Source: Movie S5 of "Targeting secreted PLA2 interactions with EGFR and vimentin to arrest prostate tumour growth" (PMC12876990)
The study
The authors examine how hGIIA, a secreted human phospholipase A2, acts on and inside prostate cancer cells, and test c2, a cyclic peptide designed from part of the hGIIA sequence, as a candidate inhibitor.

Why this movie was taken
It is the c2-treated member of a pair; the companion movie shows a PC-3 cell given the solvent DMSO. A live PC-3 cell (human prostate cancer line) was incubated for 24 h with purified hGIIA tagged with Alexa Fluor 568 (red, 200 ng/mL) and c2 (100 µM), then imaged on a confocal microscope with a 63x objective. Single panel; red shows the added hGIIA only, and no nuclear or membrane marker is described. Lines drawn over the spots are software (Imaris) tracks, stated to be coloured by speed (printed scale 0 to 1.5, µm/s); a time colour bar is also printed. Frames about 0.63 s apart; clock runs from 0 to 3 min 8 s. Scale bar 5 µm.

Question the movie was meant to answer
Where are the hGIIA spots in a c2-treated cell, and how, if at all, do they move and change over about 3 min?

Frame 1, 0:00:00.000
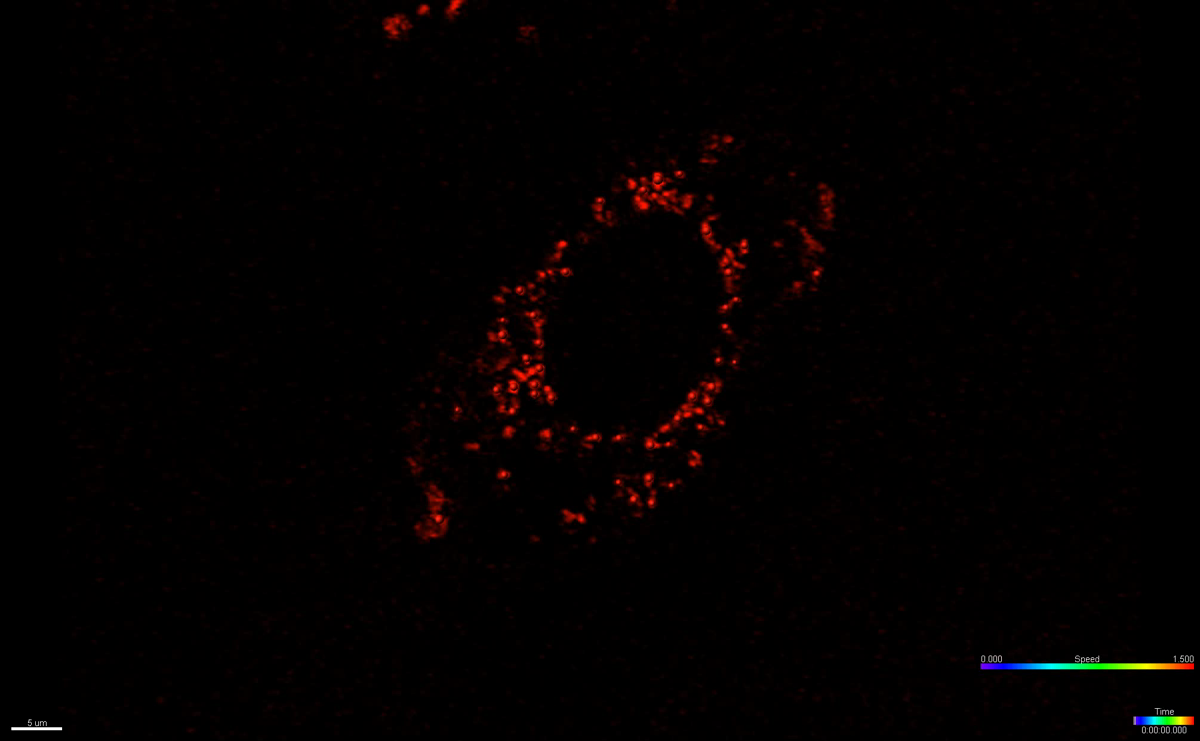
This PC-3 cell has taken up added hGIIA and, after 24 h, holds it in many separate spots in the cytoplasm, despite the c2. hGIIA is a small, strongly cationic enzyme that cleaves phospholipids at the sn-2 position, releasing fatty acids such as arachidonate. In other cells it binds heparan sulphate proteoglycans and can be internalised, and it also binds vimentin, an interaction c2 is reported to disrupt. Endocytic vesicles normally shuttle along microtubules, with dynein carrying them inward and kinesins outward, so spot motion can report how the cell handles its cargo.

Here the spots crowd around a dark oval about 18 by 22 µm, almost certainly the nucleus, which contains essentially no hGIIA signal. They are densest in clusters along its flanks and at one pole. Their discrete, roughly submicron to micron size and juxtanuclear position fit late endosomes or lysosomes, though no marker confirms this. Dimmer patches lie further out at opposite ends of the cell, perhaps at its edge, and more signal nearby probably belongs to a neighbour. c2 has therefore not abolished uptake, but whether it reduced it needs the DMSO cell. No tracks are drawn yet, so motion is still unknown.

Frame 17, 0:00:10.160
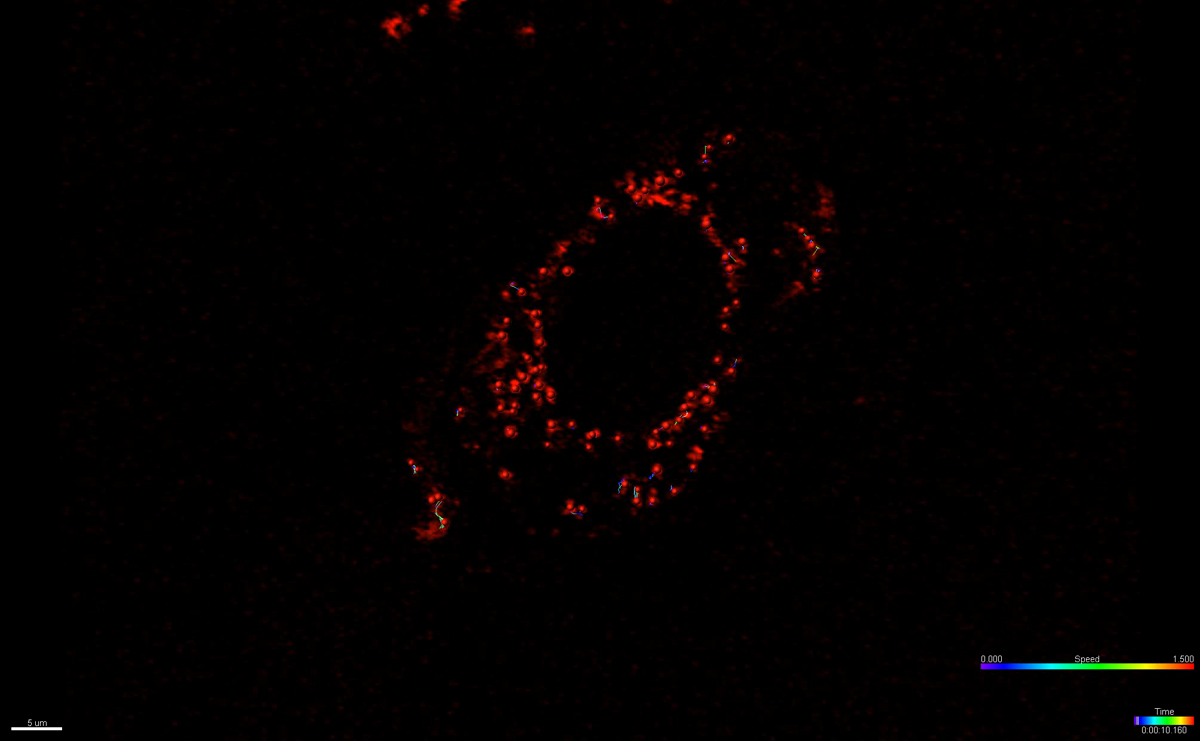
The cell is holding most of its hGIIA cargo in place while moving a minority of spots over short distances. Over 10 s the ring around the nucleus keeps its layout, and many spots, especially along the nuclear edge, stay within about a spot's width, as if tethered or confined in crowded cytoplasm. Small groups beyond the nucleus's lower pole rearrange locally.

The roughly twenty tracks now drawn mostly span 1 µm or less, with one of nearly 3 µm in the lower outlying patch; they are bent and share no inward or outward direction. Near the nucleus most are coloured for low speeds, up to about 0.5 µm/s; at that level, wobble or position error between frames could contribute. Faster segments, approaching 1 µm/s, lie mainly in the two outlying patches. That speed is within the range of microtubule motors, so brief motor-driven runs are plausible, but mislinking among dim, crowded spots could mimic them. Motion therefore persists with c2; whether c2 slows it needs the DMSO cell. The nuclear area remains free of hGIIA spots.

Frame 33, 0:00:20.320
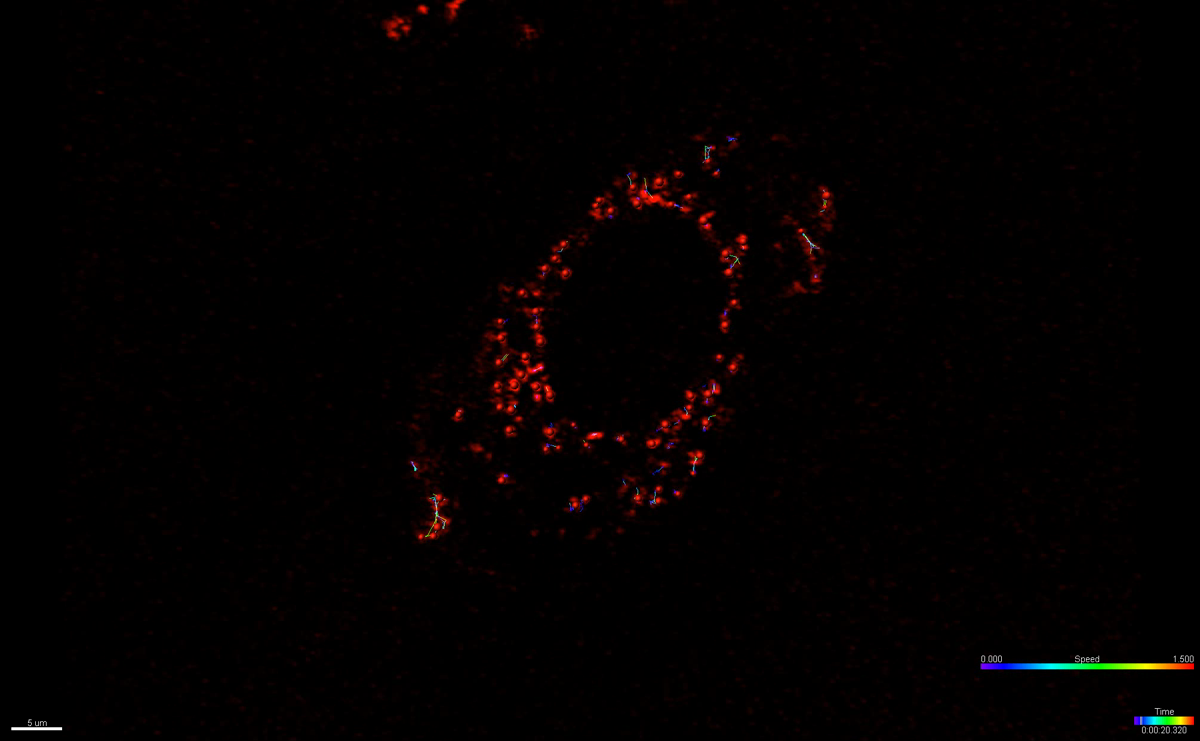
The cell keeps its hGIIA-loaded compartments around the nucleus while jostling many of them over short distances. After another 10 s the perinuclear ring is still recognisable, and most spots on the nuclear flanks have shifted by about a spot's width or less. The cluster at the upper pole has loosened slightly as its spots rearranged, and no stream of cargo heads inward or outward.

Short, bent tracks now appear around much of the ring. Segments approaching 1 µm/s occur at that pole and along the flanks too, so faster steps are not mainly confined to the outlying patches, as I suggested earlier. Brief motor pulls interrupted by tethering or opposing motors would give this pattern. However, 1 µm/s is only about 0.6 µm per frame, close to the spacing of crowded spots, so mislinking remains possible, especially in the branched tracks of the lower outlying patch. More tracks need not mean more movement. The nucleus still excludes hGIIA.

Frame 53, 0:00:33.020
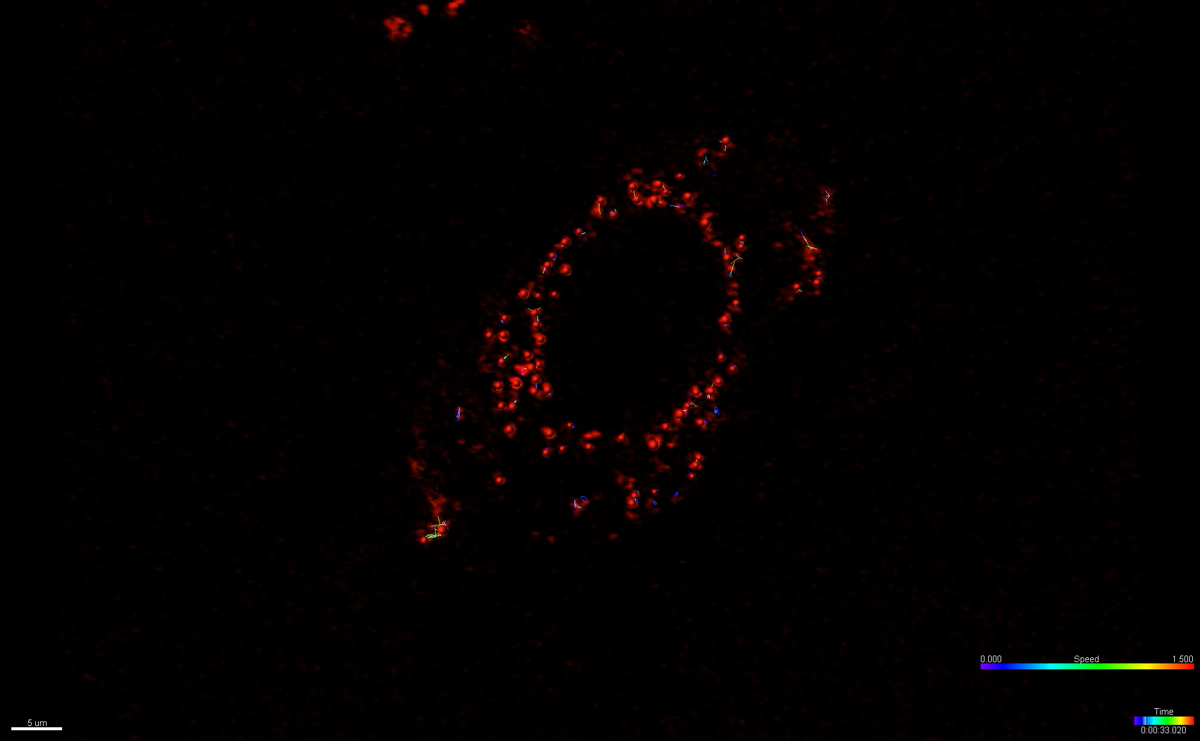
The cell still holds most of its hGIIA-loaded compartments in place, and what motion it allows them stays local. The perinuclear ring keeps its layout over nearly 13 s. Even a spot sitting alone between the nucleus and the lower outlying patch, where crowding cannot confuse the linking, ends within about its own width of where it began, with a mostly slow track. That favours real tethering or confinement of these compartments.

The faster tracks look less like transport. In the patch beyond the nucleus's upper right side, a bent track about 2 µm long keeps nearly the same shape and place throughout, while in the lower patch the elongated tracks give way to compact zigzags near its tip. Cargo shuttling back and forth could do this, as opposing motors would. However, spots are at times visible together near both ends of the bent track, so the software switching between neighbouring dim spots is likelier.

Somewhat fewer tracks show around the ring now. Each line displays only about the last 13 s of a path, and tracks come and go as spots are detected or lost, so this does not establish slowing. Nuclear exclusion is unchanged.

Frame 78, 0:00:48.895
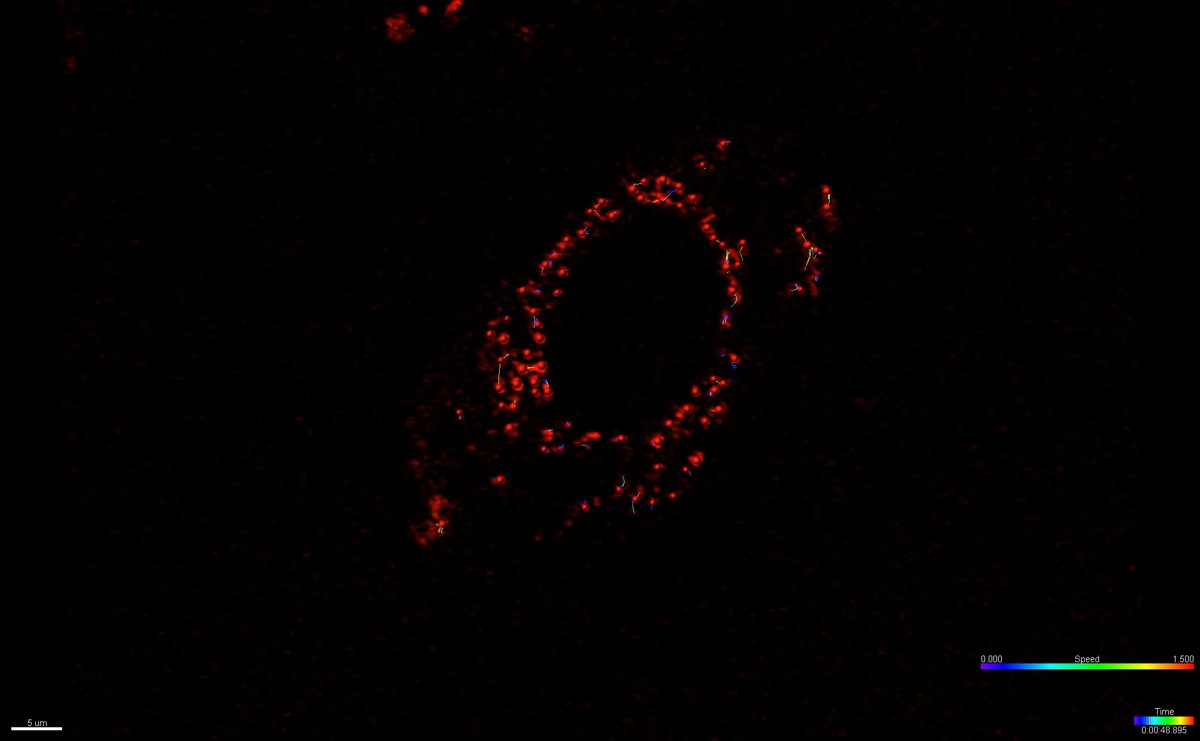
The cell keeps its hGIIA-loaded compartments confined around the nucleus, and they go on making short local shifts without net transport. After nearly 16 s most of the ring is still recognisable, and the isolated spot beyond the lower left flank has again moved less than about its own width. Continued tethering or crowding explains this better than a brief pause.

The clearest possible exception is a fairly straight track about 2–3 µm long in the crowded left cluster, coloured for somewhat more than 1 µm/s and running along the nucleus rather than toward or away from it. It is drawn within about 1.3 s between two spots that stay in place before and after, with a small spot between them for only one frame. A rapid hop by one small vesicle is possible, but a false link between two stationary compartments is likelier. The line's persistence for several seconds says nothing either way, because each track stays on display for about 13 s.

Below the nucleus, loosely spaced spots rearrange over 1–2 µm, so less crowded compartments probably have more freedom. The lower outlying patch loses its long zigzag tracks and looks dimmer and more diffuse, perhaps because cargo drifts out of focus. No hGIIA spots enter the nucleus.

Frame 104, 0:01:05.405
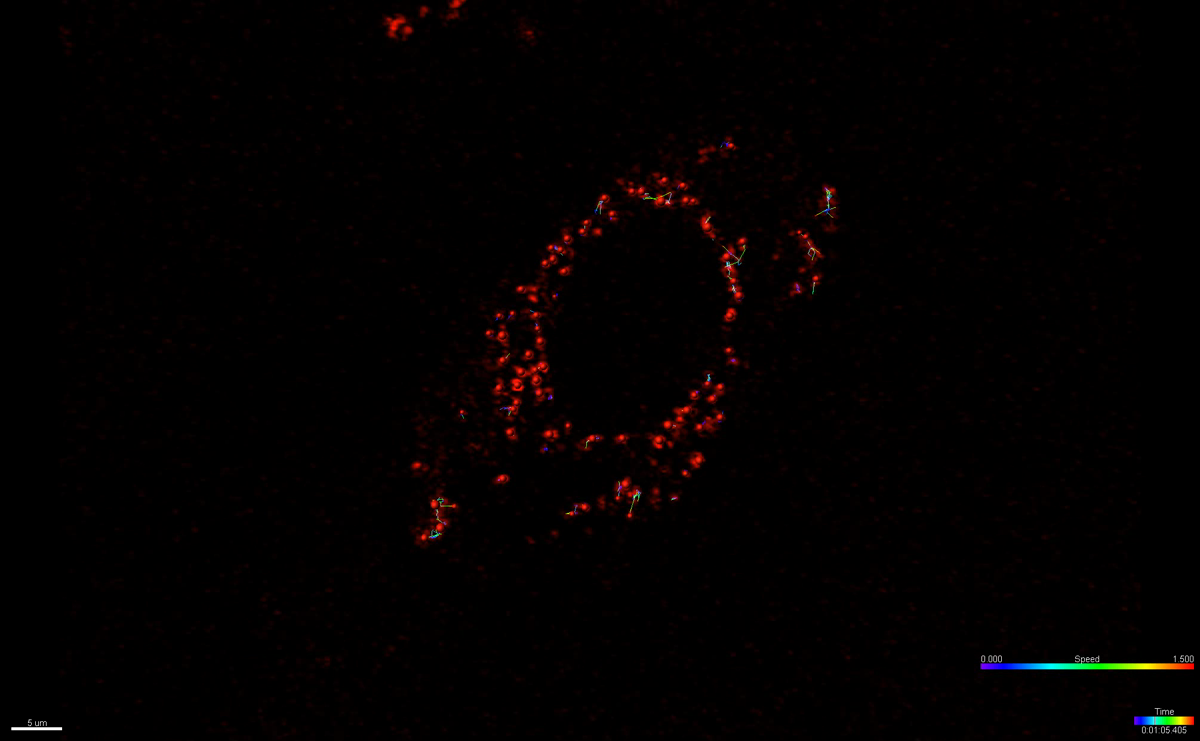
The cell keeps its hGIIA-loaded compartments confined around the nucleus, with local movement but no net transport. After another 16.5 s the ring's outline and the crowded left cluster are still recognisable, and the isolated spot beyond the lower left flank remains within about its own width. It has now done so for over half a minute, strengthening the case for lasting tethering or confinement.

The straight track in the left cluster has gone only because its 13 s of display ran out; the spots at its two ends were still in place while it was drawn. Faster, angular tracks now gather on the upper right nuclear flank and in the loose group below the nucleus. One below the nucleus, coloured near 1 µm/s, spans about 2 µm but is drawn in a single frame step, to a place where a dim spot had already been visible for several seconds and then briefly brightened. A link to that neighbour explains it better than a run, although the spots around it have regrouped, so some slower real motion is likely.

The lower outlying patch has resolved into distinct spots and regained zigzag tracks. Its earlier dimming was therefore probably a passing change in focus, not lost cargo. The nucleus still contains no spots.

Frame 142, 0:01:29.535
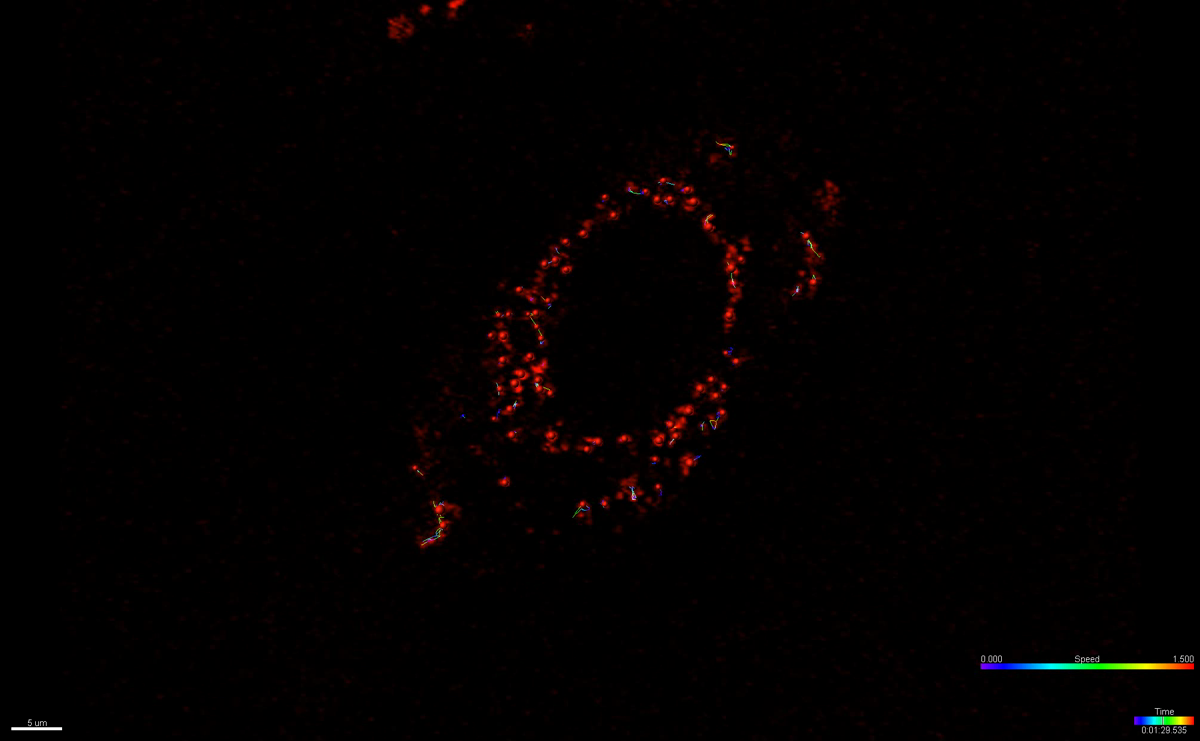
The cell still confines most of its hGIIA-loaded compartments around the nucleus, with small rearrangements but no net inward or outward transport over 24 s. The isolated spot beyond the lower left flank remains within about its own width of its earlier position, so its restraint has now lasted most of the movie so far.

The row of spots on the upper right flank stays recognisable, as does the loose group below the nucleus, although spots there have regrouped, consistent with real local movement. The long angular tracks beside both disappear, but this only means that their roughly 13 s of display have ended. A new track about 2 µm long runs along the inner left edge. It passes through two or three spots that hold nearly the same places before and after, so switching between closely spaced compartments is likelier than a motor-driven run.

Beyond the upper right flank, the far end of the outlying patch blurs from distinct spots into haze and loses its tracks. Cargo leaving the focal plane is likelier than dispersal or release, though neither is excluded. The nucleus remains free of spots.

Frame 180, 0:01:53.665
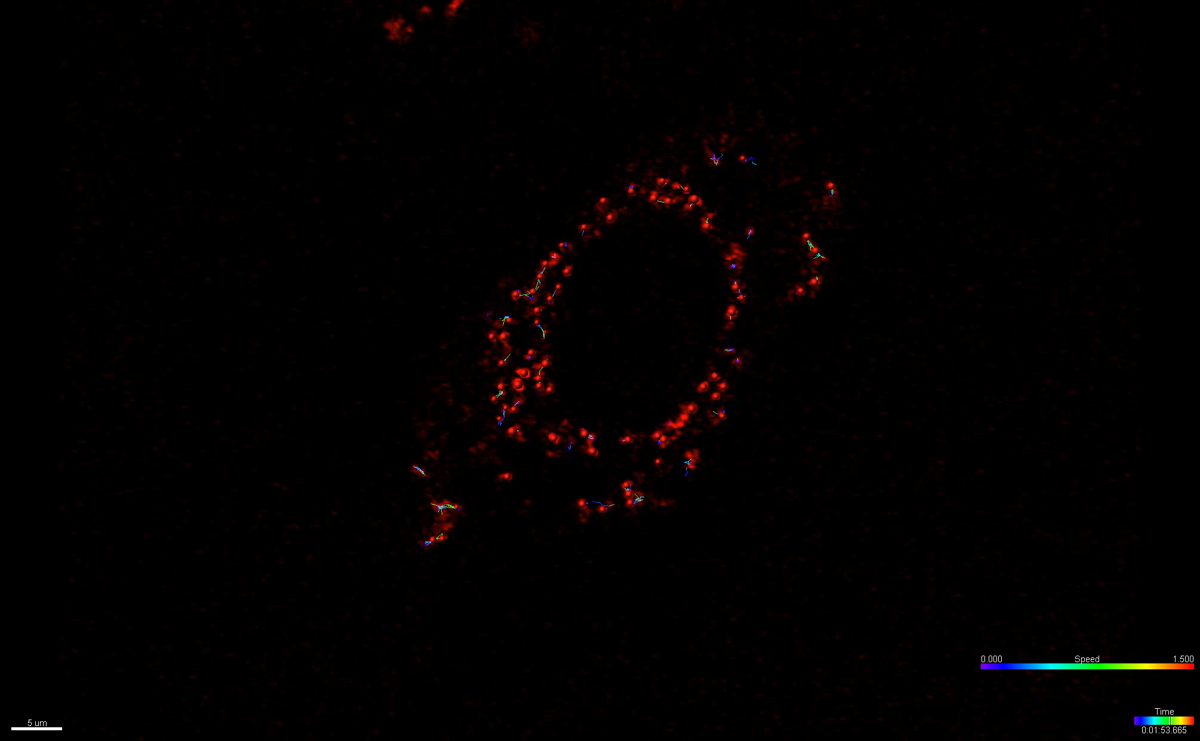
The cell still holds its hGIIA-loaded compartments around the nucleus, with no net transport over another 24 s. The isolated spot beyond the lower left flank again shifts by only about its own width.

One spot on the upper right flank gives a clearer view of real movement: it drifts roughly 1 µm and separates from the ring, averaging only about 0.05 µm/s. Slow crawling or a loosened tether fits that better than a sustained motor run. New tracks on the upper left flank and across the lower outlying patch reach about 2–3 µm, but spots there are too close together to rule out linking errors.

The far end of the upper right patch, hazy before, shows a distinct spot again, favouring a focus change over release. In the left cluster many spots look like rimmed discs, but these are shaded balls that the tracking software draws over the signal. They do not show that hGIIA lines the membrane of hollow endosomes. The nucleus stays free of spots.

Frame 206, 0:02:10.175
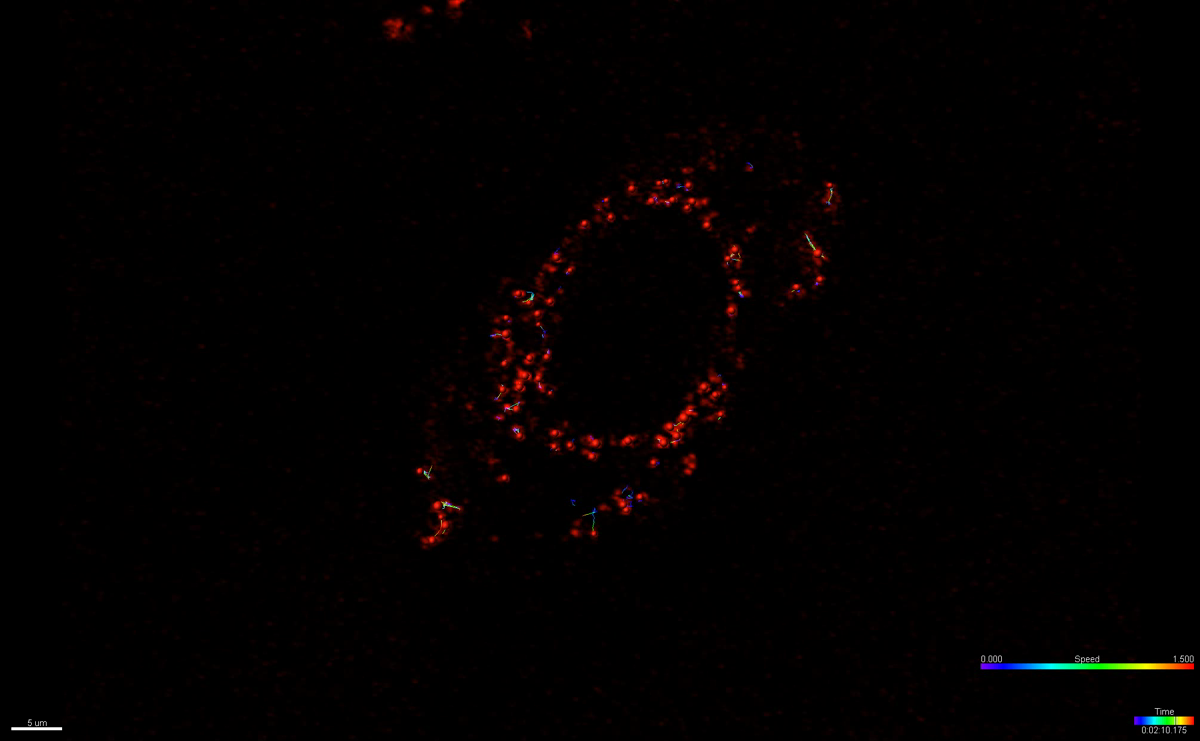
The cell still keeps its hGIIA-loaded compartments around the nucleus, but in a loose group below it one spot makes a clear outward move. That spot stays within about 1 µm for some 12 s, then travels about 2 µm away from the nucleus in the last 4–5 s, including about 1.4 µm in under 2 s, or roughly 0.7 µm/s. The visible spot leads its growing track at each step, so this is real movement and not a link between neighbours. The straight path and speed suit a short pull by a microtubule motor, probably a kinesin. A second spot beside it shifts about 2 µm in the same direction over the last 6 s, although other spots lie close to its start, so its identity is less certain. Their shared timing could mean a common microtubule, or local cytoplasmic flow carrying both. No general outward flow develops.

The isolated spot beyond the lower left flank stays within its own width, so restraint differs between compartments. On the upper left flank the row of spots thins, and the small group beyond the upper pole fades into haze; cargo leaving focus is the simplest reason for both. The nucleus remains free of spots.

